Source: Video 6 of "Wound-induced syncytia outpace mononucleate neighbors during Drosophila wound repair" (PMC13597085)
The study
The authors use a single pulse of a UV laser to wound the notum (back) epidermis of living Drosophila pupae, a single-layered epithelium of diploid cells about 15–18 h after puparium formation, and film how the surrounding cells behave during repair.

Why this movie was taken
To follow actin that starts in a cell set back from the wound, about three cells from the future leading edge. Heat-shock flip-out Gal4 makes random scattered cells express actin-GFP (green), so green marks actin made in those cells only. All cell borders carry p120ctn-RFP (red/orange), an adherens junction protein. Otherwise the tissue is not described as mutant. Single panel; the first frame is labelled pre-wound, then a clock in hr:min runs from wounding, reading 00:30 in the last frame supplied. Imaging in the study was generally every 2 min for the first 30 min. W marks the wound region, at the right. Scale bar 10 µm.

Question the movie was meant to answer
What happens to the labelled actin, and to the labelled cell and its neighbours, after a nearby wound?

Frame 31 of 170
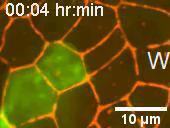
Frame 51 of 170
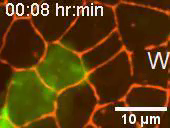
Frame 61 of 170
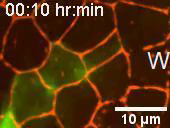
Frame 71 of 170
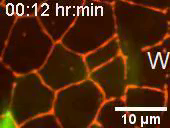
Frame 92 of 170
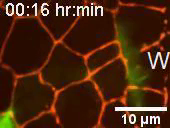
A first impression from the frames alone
Cytoplasm mixes more than 20 minutes before the shared adherens junction is lost. Seen: actin-GFP fills the recipient by 2 min while the p120ctn border is still continuous. That border only fragments at 24-30 min, while the pair's other borders stay sharp. Inference: the first opening lies basal to the adherens junction or is too small to see, and the apical junction is cleared later by a separate step. Scoring fusion by border loss alone would then miss early fusions or date them late.

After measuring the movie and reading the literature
Wounded cells share contents before border vanishes
After a nearby wound, one labelled fly skin cell shared its actin with its neighbour within two to four minutes, while the visible junction between them first broke about twenty minutes later; the source paper already reports this order of events.

What could not be tested comes first. The movie is flat, with no lateral or septate junction marker, so it cannot show where the first opening lies or whether junction clearance is a separate step. No figure image was available.

The observation is real in the one donor-recipient pair of this movie. Before wounding, donor, recipient and bystander read 180, 52 and 51; at 2 min they read 151, 123 and 61, and at 4 min 125, 134 and 50. Sharing is therefore clear at 2 min and equal by 4 min. At 0 min a second neighbour rises as much as the recipient, so that time does not count as mixing.

The shared p120ctn border shows no gap from pre-wound through 22 min. The gapped fraction is then 0.17, 0.20, 0.41 and 0.39 at 24-30 min, while three control borders of the same cells show none from 10 to 30 min. The lag is about 22 min with 2-min sampling.

Some measurements went the other way. One control border gave a transient false gap at 0-8 min, so the onset at 24-26 min rests on the sustained fall and the visible break, not on a single threshold. Recipient green was also graded along the border direction, about as steeply as in a neighbour with a faint haze. Equality with the donor from 4 to 10 min, rather than uniformity, is the evidence for shared cytoplasm.

In Video 2 one pair shares by 0-2 min and its border is broken at about 14 min, although its green is saturated. In Video 3 one donor shares within minutes but shrinks later without border breakdown. Sharing before border breakdown is thus 2 of 2 breakdown pairs that I examined, one measured and one by eye.

The source paper already says this, with 11 of 11 cases, a delay of more than 10 min, and border breakdown named a lagging indicator of fusion. Its Figure 8 legend notes the breakdown in this very pair at 30 min. Its Discussion favours apical opening but names a basal start with later junction disassembly as possible. In C. elegans, junction-marker loss likewise marks the final stages of fusion.

The observation is confirmed. The late-dating inference is supported and already published. The basal opening and the separate clearance step remain untested. What is left is one lag value consistent with the paper.

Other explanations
1. Donor lamella under an intact recipient, about 4%. For: panels of this experiment switch from single Z slices to maximum projections (Fig 8 legend); apical outlines do not match basal positions (Fig 1 supplement 1D legend); recipient green has a slope of about 1 unit per px along the border direction. Against: recipient green equals the donor from 4 to 10 min and shows no consistent fall away from the donor after 2 min (-0.26 to +0.17 per px). The lower neighbour's haze falls with x (-0.5 to -1.05 per px at 2-10 min) and stays below the donor until all green fades at 12 min. Calling that haze underlap is inference.

2. Global haze or display rescaling, under 2%. All cells rise at 0 min, but from 0 to 4 min the bystander falls 67 to 50 while the recipient rises 79 to 134.

3. Bleaching or focus causing the border loss, about 3%. Three control borders show no gap from 10 to 30 min.

4. Apical gap too small to see at 2 min: not excluded. It changes the site, not the order of visible events.

5. Gap-junction transfer: unlikely from the size of actin-GFP (established knowledge, about 70 kDa); not tested.

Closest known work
PMC13597085 (source, opened): same movie, same order, same conclusion with n = 11. Left as new: one lag value of about 22 min, inside the paper's 'more than 10 min'.

PMC4723337 (opened, passages): C. elegans hypodermal fusion; AJM-1::GFP disappearance marks 'the final stages of fusion'. Same idea; differs in being developmental and EFF-1 dependent.

PMC7860123 (opened, passages): adult fly wound syncytia, scored from FasIII outlines and nuclei in fixed tissue at 3 days; no cytoplasmic mixing or timing in the passages returned.

Mohler 1998: not found by search; known only as cited in the source Discussion, for fusion starting apically.

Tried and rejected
Mixing already at 0 min: rejected, because the lower neighbour rises equally. Locating first entry from the green gradient: uninformative, since bright actin foci and projection confound it. Downstream cells 3 and 4: green rises above the bystander by 10-12 min (49 and 29 against 13, then 38 and 35 against 13), and their borders look continuous at 30 min; by eye only, so not counted. Traced-path border minimum alone: not specific, because a control border dipped as low at 0-8 min; replaced by the strip method, which kept the same false dip early but none later. Watershed outlines leak in places, for example the donor at 8 min. Figure viewing failed twice.

